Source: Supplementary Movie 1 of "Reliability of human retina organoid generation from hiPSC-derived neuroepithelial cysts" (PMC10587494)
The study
The authors test how reliably a culture protocol makes retinal organoids from several human induced pluripotent stem cell (hiPSC) lines. Undifferentiated adherent hiPSCs are dissociated into small clusters, which are then embedded in Matrigel.

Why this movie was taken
It is part of the basic description of the first step of the protocol. The cells are a reporter hiPSC line (ACTB-mEGFP, AICS-0016) in which beta actin is tagged with GFP, so that all cells can be followed. Freshly dissociated clusters in Matrigel were seeded in a glass-bottom dish and kept at 37°C, 5% CO2. Left panel: phase contrast (grey). Right panel: ACTB-mEGFP (green). Spinning disk confocal system, 20x objective. Imaging started at differentiation day 0, one frame per hour; elapsed hours are printed in the frames. The file opens with a title card, and some frames are repeats. Scale bar 25 µm.

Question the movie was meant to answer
How do the shape and internal organisation of an hiPSC cluster change, if at all, after embedding in Matrigel, and when?

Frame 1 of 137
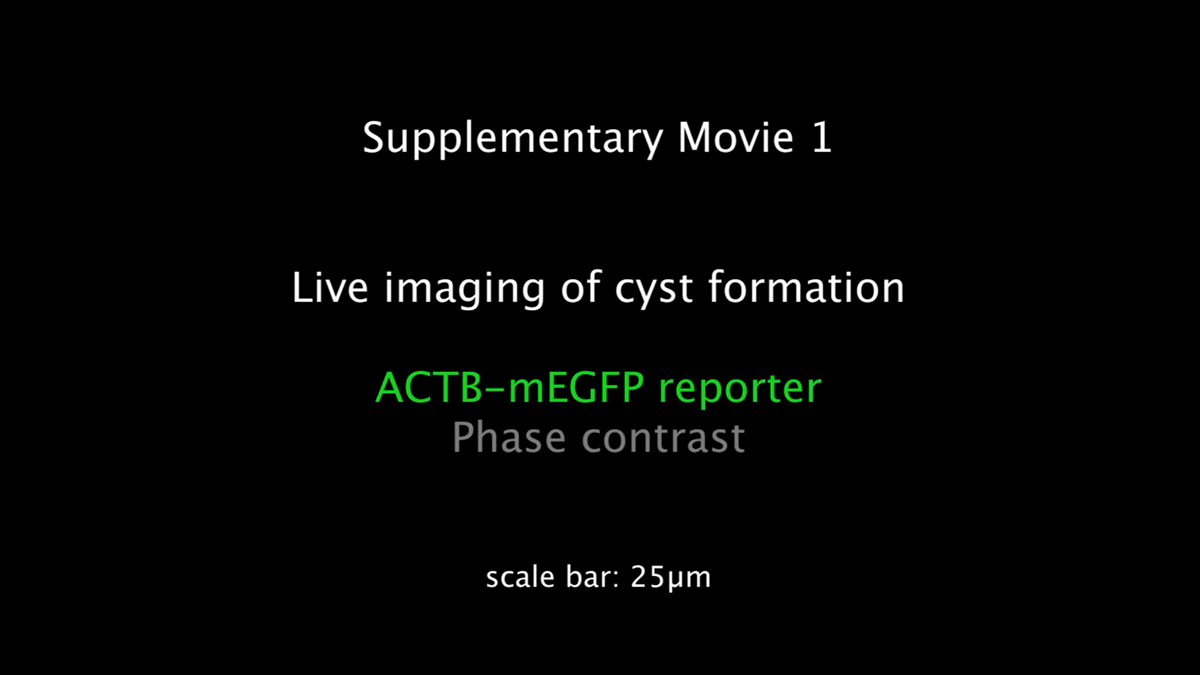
The system is a small clump of human induced pluripotent stem cells, freshly detached from an adherent culture and embedded in Matrigel, a gel rich in laminin and collagen IV. Pluripotent stem cells are epithelial: E-cadherin and tight junctions bind them to their neighbours, and in adherent colonies the apical surface faces the medium while integrins hold the basal side. Dissociation disrupts that arrangement, and the gel then offers basal contact all around the cluster. In other studies, hiPSCs in such a matrix orient their basal side outward, gather apical proteins and actin at a shared central site, and open a lumen there by pumping fluid and separating membranes, rather than by killing inner cells.

Beta actin-mEGFP, expressed in every cell, should report the cortex beneath the membranes and any actin-rich apical surface, while phase contrast shows the cluster's outline and any cavity. The experiment asks whether and when a solid cluster becomes a hollow, polarised epithelium, a possible starting point for the neuroepithelium that gives rise to retina.

No cells are visible yet. This title card names "cyst formation" as the process, but it gives no evidence about the cluster's initial shape, polarity or lumen, so the starting state must come from the next frames.

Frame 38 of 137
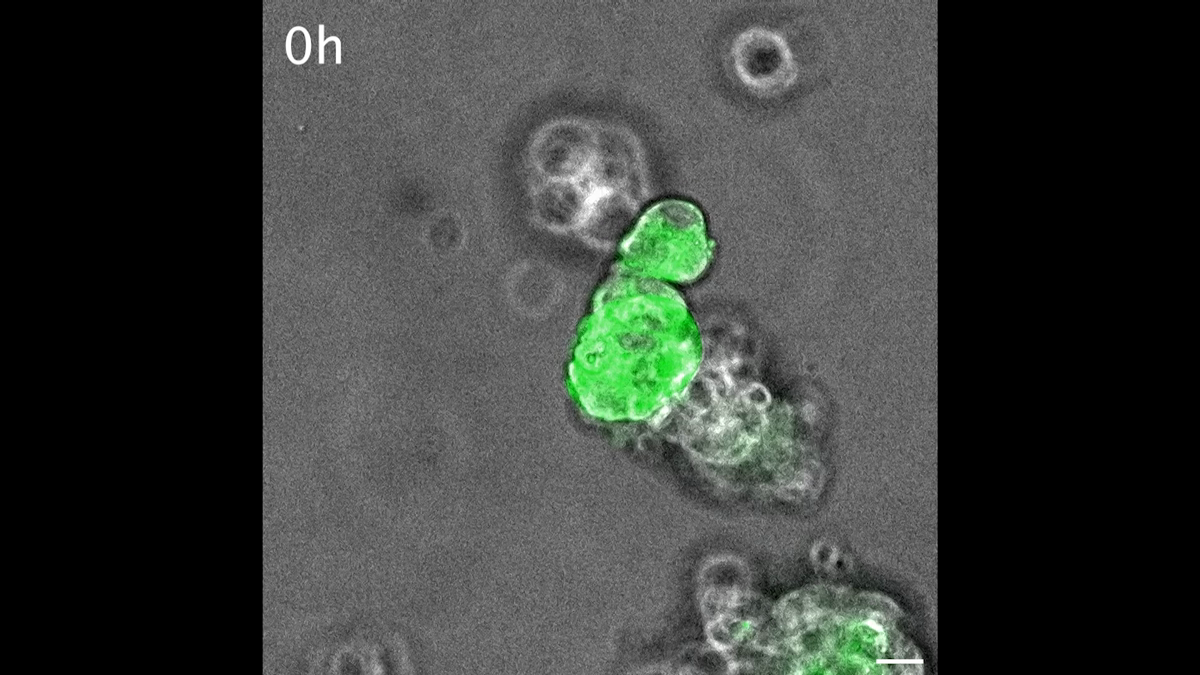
At 0 h the hiPSCs are a compact, apparently solid aggregate with no obvious shared apical centre. The main cluster is a larger rounded mass with a smaller lobe pressed against it, probably because dissociation left uneven fragments of the colony. Beta actin-mEGFP fills the cell bodies and marks parts of the outer cortex, but it neither gathers at one central site nor lines a cavity. The dim ovals inside are most likely nuclei, where actin is scarce, although small vacuoles or tiny pre-existing lumens cannot be excluded in this single section.

The smooth outline suggests that the cells still adhere to one another and that cortical tension is rounding them up. Nearby clusters look looser and bumpier, with some rounded single cells; their weak signal partly reflects lying outside the confocal plane. This is the baseline: reorganisation would appear as actin concentrating internally, then a cavity opening there.

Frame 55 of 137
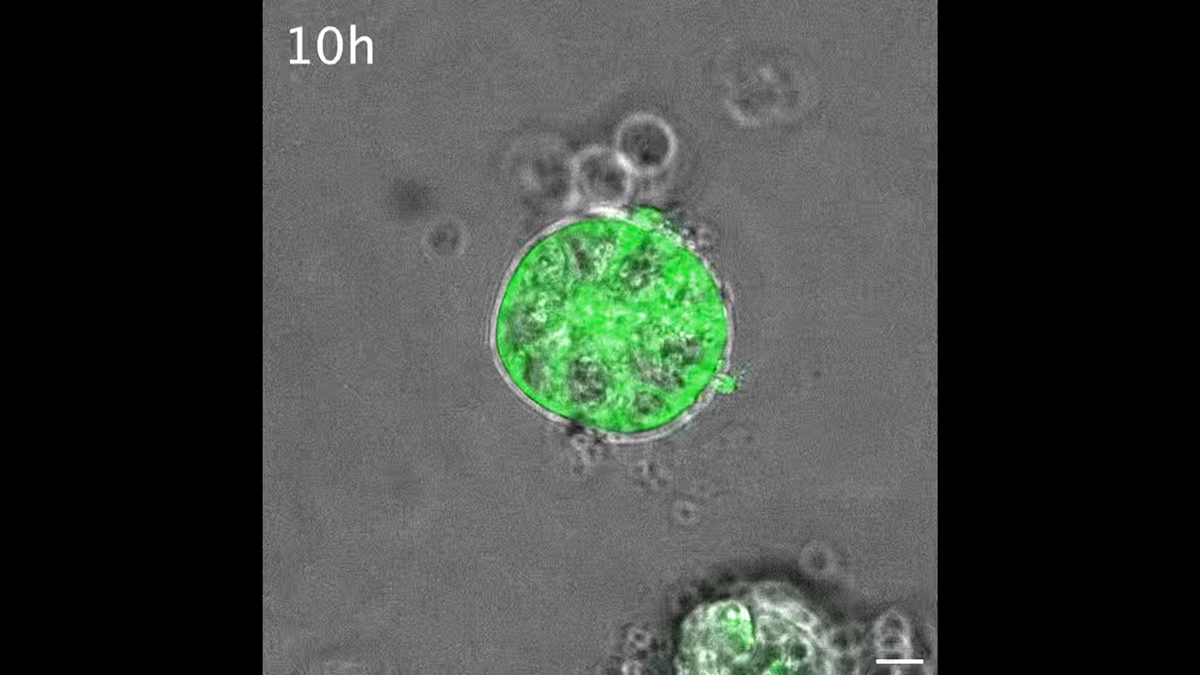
The hiPSCs first compact into one sphere, then begin to arrange themselves radially. Within about 2 h the lobe and the looser neighbouring clump have been drawn into the main mass, leaving only a crescent on one side, and by 3 h the aggregate is round. The clump I called separate was therefore probably joined to it, or fused with it. E-cadherin adhesion and cortical actomyosin tension could drive this speed, since cell division would be too slow.

From 5 h, and clearly by 8–10 h, the dim ovals, probably nuclei, form a peripheral ring around a centre filled with beta actin-mEGFP. This suggests that cells are elongating toward a common centre, with nuclei on the gel-facing, presumably basal side. The central signal is broad, so it may be converging cytoplasm as well as apical actin; polarity markers would be needed to tell.

Small fragments remain outside, probably excluded or dying cells. No lumen is visible by 10 h, so radial order comes before any clear cavity.

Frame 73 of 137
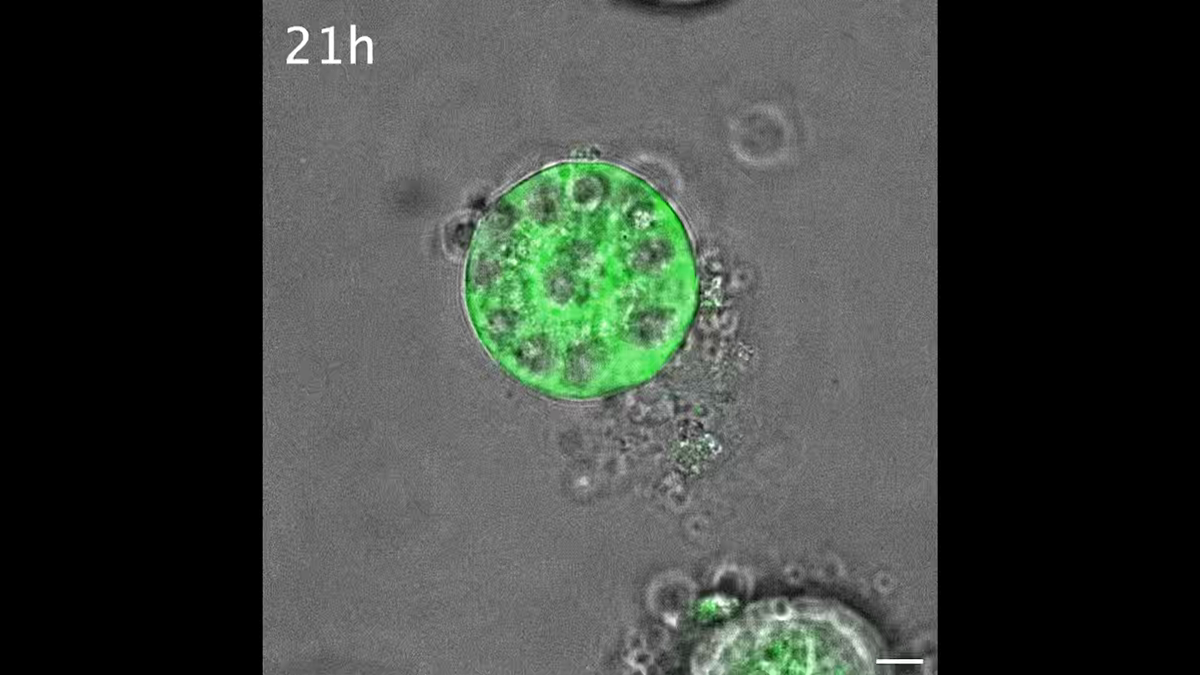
The hiPSC cluster begins to hollow while it sheds cells. Beta actin-mEGFP faintly rings a small dim spot at the centre at 14 h, the ring is lost at 17 h, and by 19–21 h it encloses a space about 45 µm across. This is probably an early lumen bounded by the cells' shared apical cortex, since the probable nuclei stay in a ring on the gel-facing side. The centre still looks textured in phase contrast, so it probably holds cell bodies or debris, or is overlaid by cells above and below; the actin ring, not a clear hole, is the evidence for a cavity.

At 12 h a clump protrudes from one flank. By 13–14 h it has become separate balls; one remains at 19 h and only granular debris at 20–21 h. The likely sequence is extrusion of poorly integrated or damaged cells, then death outside, while neighbours seal the edge. A death marker would be needed to confirm this, and the clump could be an attached fragment that moved into focus.

The cluster widens only from about 120 to 127 µm, so the space opens mainly by rearrangement inside it. The neighbouring cluster smooths into a dome too, so rounding is not unique to this one.

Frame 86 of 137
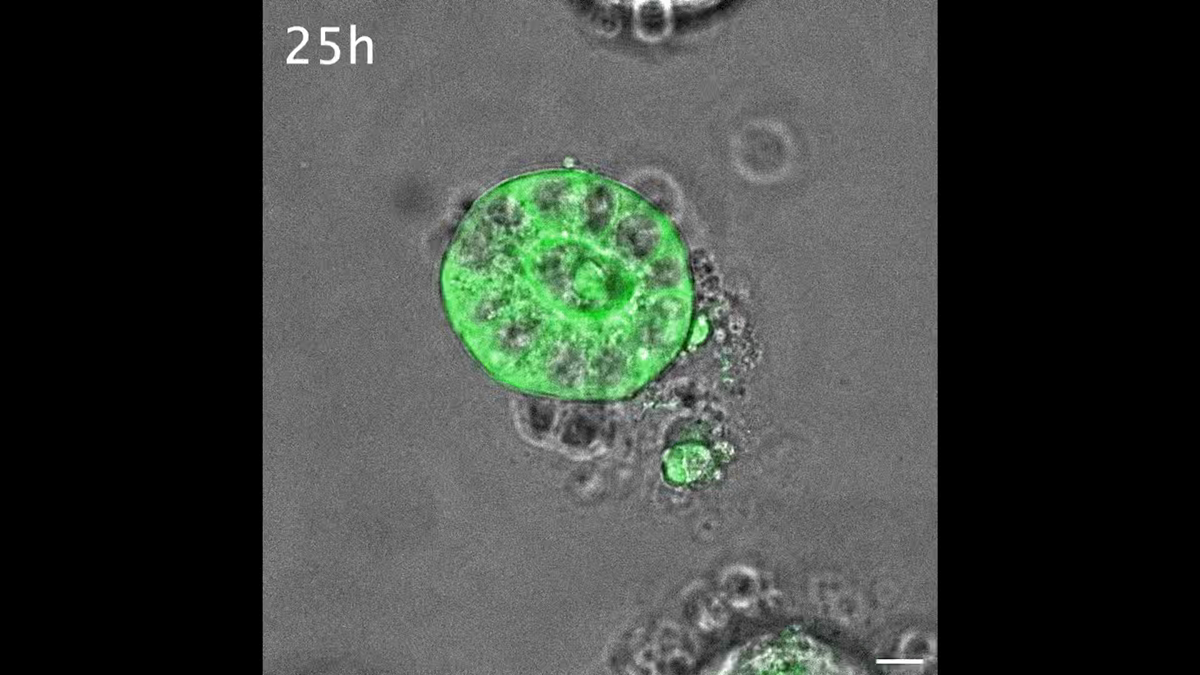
The young hiPSC cyst widens its lumen while cells in its wall appear to divide. At 22–23 h beta actin-mEGFP forms a broad collar around the dim, textured centre, and by 25 h it is a sharp rim around an oval space roughly 60 by 40 µm, enclosed by about one layer of tall cells. The rim is probably the shared apical cortex, since the likely nuclei lie toward the gel-facing side. Fluid secretion and membrane separation could be widening the space. A rounded, actin-bearing body lies inside it at 25 h, probably a cell trapped or shed there, so clearance of inner cells may also contribute.

At 22 h one wall cell, and at 24 h two, are swollen and evenly filled with beta actin-mEGFP, with no dim nucleus; they are probably rounding for mitosis. The 24 h outline bulges beside one of them, which fits pressure from a rounding cell.

At 24 h bright cells also appear in the outside debris. Neighbouring clusters shift, so a changed focal plane may add to how sharp the cavity looks at 25 h.

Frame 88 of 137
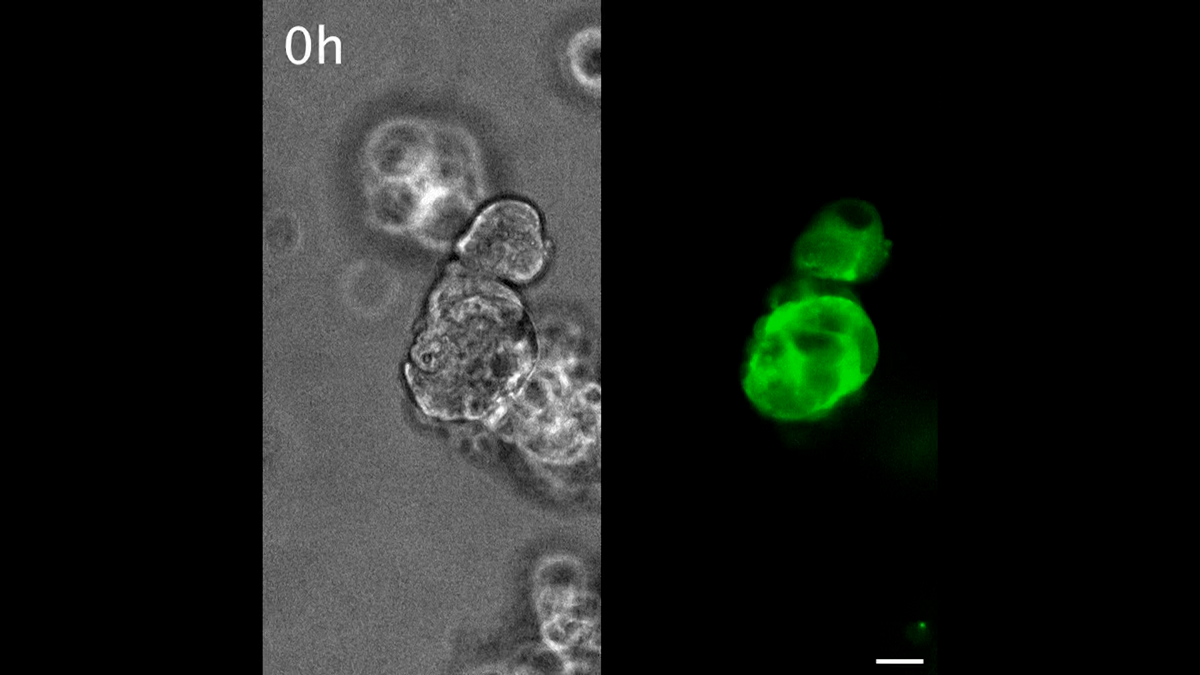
The hiPSCs are shown again at their starting state, now with phase contrast and beta actin-mEGFP side by side. The outline, lobe and surrounding debris match the first 0 h view, so this is the same cluster before it rounded: the cyst has not collapsed, and what follows is no independent test. What the separate actin view can add is the internal organisation that the overlay partly hid.

The main mass is about 70 µm across, and a roughly 45 µm lobe joins it at a narrow contact, probably because dissociation left two weakly connected fragments. Beta actin-mEGFP is strong along much of the main mass's periphery and in wedges between dim areas, with no ring around a common centre; the centre is no brighter than the rest. Most dim areas are probably nuclei; the lens-shaped one near the middle could instead be a vacuole or small lumen. In the lobe, the actin signal is somewhat stronger toward the main mass, possibly reflecting adhesion there, although cell overlap or out-of-focus signal could produce the same pattern.

This supports the earlier reading that the cluster starts without clear radial order.

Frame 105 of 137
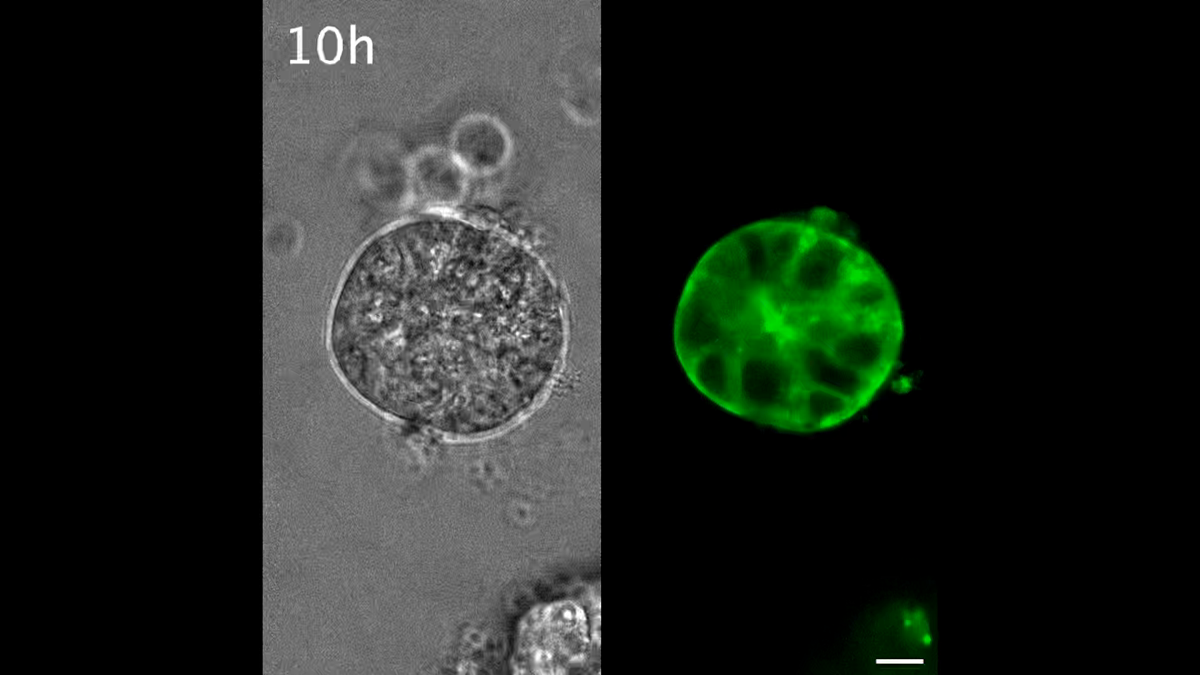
The hiPSCs merge and then polarise toward one centre, and the separate beta actin-mEGFP view shows this focus earlier and more sharply than the overlay did. By 2 h the two lobes form one egg-shaped mass, and by 3 h it is round and about 110 µm across. The gain exceeds what the lobe alone could supply, which fits the adjoining clump having fused too, although a section nearer the equator would add to it.

Beta actin-mEGFP at the centre is close to the cluster average at 0–1 h, about 1.4 times it at 3 h, 1.6 times at 5 h and 1.7 times at 9–10 h. By 7–8 h the probable nuclei form a peripheral ring, separated by thin actin-marked cell borders that converge on the centre like a rosette. At 10 h the central signal is a compact, star-shaped focus, which favours a shared apical site over merely converging cytoplasm. Tiny dark gaps within it at 8 h could be an incipient lumen, but none has widened. The cluster grows only to about 122 µm meanwhile, so this order arises mainly by cells reorganising in place.

Rounded fragments collect outside from 3–5 h, probably excluded or dying cells, while the gel-facing edge becomes smooth.

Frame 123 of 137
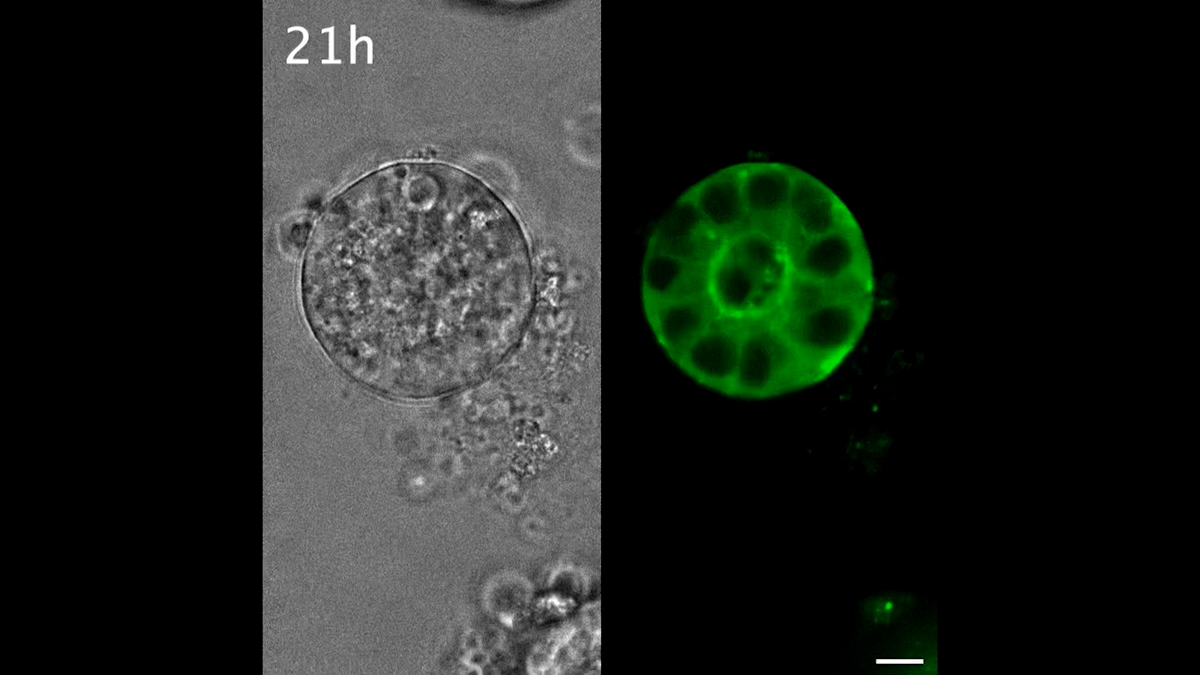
The hiPSC cluster is opening a lumen at the rosette's centre. The star-shaped actin focus breaks into short lines around tiny gaps at 11–13 h, and at 14 h beta actin-mEGFP rings a small dim space about 25 µm across, probably the shared apical surface separating. The ring is U-shaped at 15 h, not discernible at 16–17 h, back as a long slit at 18 h, closed at 19 h and about 46 by 40 µm at 21 h. The 16–17 h loss is probably a section that misses the lumen, though collapse is possible, so lasting opening is certain only from 18 h. Probable nuclei stay on the gel-facing side, as expected of one polarised layer. The cluster widens little, from about 122 to 127 µm, so the cavity opens mainly by internal rearrangement. Bright granules lie inside the ring from 14 h onward, which suggests trapped cells or debris alongside fluid.

At 12 h the protrusion on one flank is linked to the centre by an actin-rich line, probably a cell border drawn out toward it. The line is gone once the balls have separated at 13 h, so at least one departing cell may have kept a contact reaching the rosette's centre. This fits extrusion, but a border that merely points that way would look the same.

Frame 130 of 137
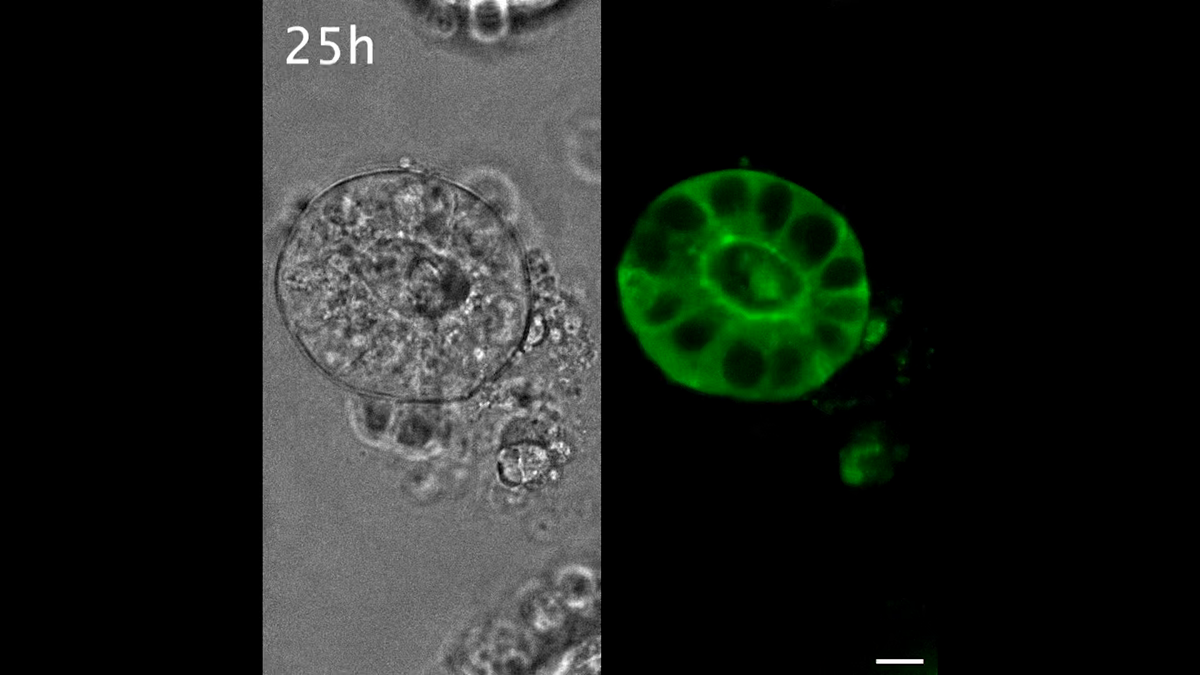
The young cyst enlarges and then lengthens its lumen while cells in its wall appear to divide. At 22 h one cell, and at 24 h two, are swollen and rounded with evenly spread beta actin-mEGFP and no dim nucleus. This suggests mitosis, since nuclear-envelope breakdown lets cytoplasmic actin enter the nuclear space. An hour later ordinary cells with dim nuclei occupy each site, as expected after division, though daughters cannot be traced hourly. The rounded cells border the actin-lined lumen, as in human embryonic stem cell cysts in Matrigel, where dividing cells lie on the luminal side [PMC3554725]. The surrounding layer remains continuous, so its polarity is probably maintained through division.

The lumen grows from about 46 by 40 µm at 21 h to 53 by 43 µm at 23 h, then becomes a longer oval of about 58 by 38 µm at 25 h with little change in sectional area. The cyst itself widens only from about 127 to 133 µm. Fluid entry plus new apical surface probably drive the growth, while rounding cells pressing on the wall may help reshape it. The lumen still holds actin-bearing granules and, at 25 h, a rounded body, probably trapped cells or debris.

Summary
Dissociated hiPSCs re-form an epithelium around a new centre: they adhere, polarise, then separate their apical surfaces. The overlay and the later split panels match at every hour, so both passes show one cluster, not two.

At 0 h it is a lobed aggregate without radial order. By 3 h it has merged into a sphere about 110 µm across, probably through E-cadherin adhesion and cortical tension. From 5 to 10 h, beta actin-mEGFP gathers at a central, star-shaped focus while probable nuclei form a peripheral ring, which suggests apical surfaces facing inward and basal surfaces facing the Matrigel. Around 12–14 h, cells leave the cluster's edge and actin begins to ring a small space. By 19–21 h this lumen is about 45 µm across, and by 25 h about 58 by 38 µm, enclosed by roughly one layer of tall cells. Fluid entry and new apical membrane probably enlarge it; wall cells probably divide meanwhile.

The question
The movie answers this clearly for one cluster, partly for clusters in general. The solid, irregular aggregate rounds within 3 h, becomes radially ordered by 8–10 h, first shows a ringed cavity at 14 h and is a cyst by 25 h. Frame 38 or 88 shows the start, 55 and 105 the rosette, 123 the 21 h lumen, and 86 and 130 the cyst; the actin-only panel is clearest. The exact onset is uncertain because the ring cannot be made out at 16–17 h, probably through a focus change, and stays only from 18 h.

Apical identity is inferred here from actin alone. The companion movie of a TJP1-mEGFP (ZO-1) line supports it in an independent cluster: its lobes fuse into a sphere by about 6 h, a tight-junction focus appears at its centre at 15 h, a mesh follows at 18–20 h, and a ring bounds the lumen from about 21 h. The order is shared, the timing less so. Human embryonic stem cell clumps in Matrigel likewise gain an apical lumen within 24 h [PMC3554725]. There is no Matrigel-free control, so the gel's role is untested; elsewhere, hiPSCs form central lumens over days even in nonadhesive synthetic gels [PMC11234337].

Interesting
First, actin gathers centrally from about 5–7 h, some 7–9 h before the first clear ring; in the ZO-1 cluster the junctional focus precedes the ring by about 6 h. Polarity may be set first, with opening awaiting apical membrane delivery or fluid transport. Mouse epiblast also forms a rosette before its lumen [PMC3991392], and human pluripotent cells lacking podocalyxin mostly stay solid [PMC4620584]. I am fairly confident of the order, less of the delay, because tiny gaps at 8–13 h could be early lumen. Imaging podocalyxin and ZO-1 in 3D, with blocked ion transport, would test this.

Second, wall cells at 22 and 24 h round up beside the lumen and lose their dim nuclei, probably in mitosis. Divisions within the plane of the wall could widen it while preserving one layer. My confidence is moderate; a histone reporter imaged every few minutes would show division and its orientation.

Third, a protrusion at 12 h, linked to the centre by an actin-rich line, precedes outside balls and debris, while actin-bearing granules lie in the lumen from 14 h and a rounded body at 25 h. The cluster may expel misfit cells both ways. Confidence is low; cell death is not needed for the cavity in mouse epiblast [PMC3991392]. Single-cell tracking with a caspase reporter and caspase inhibition would separate death from live extrusion and show whether hollowing needs it here.

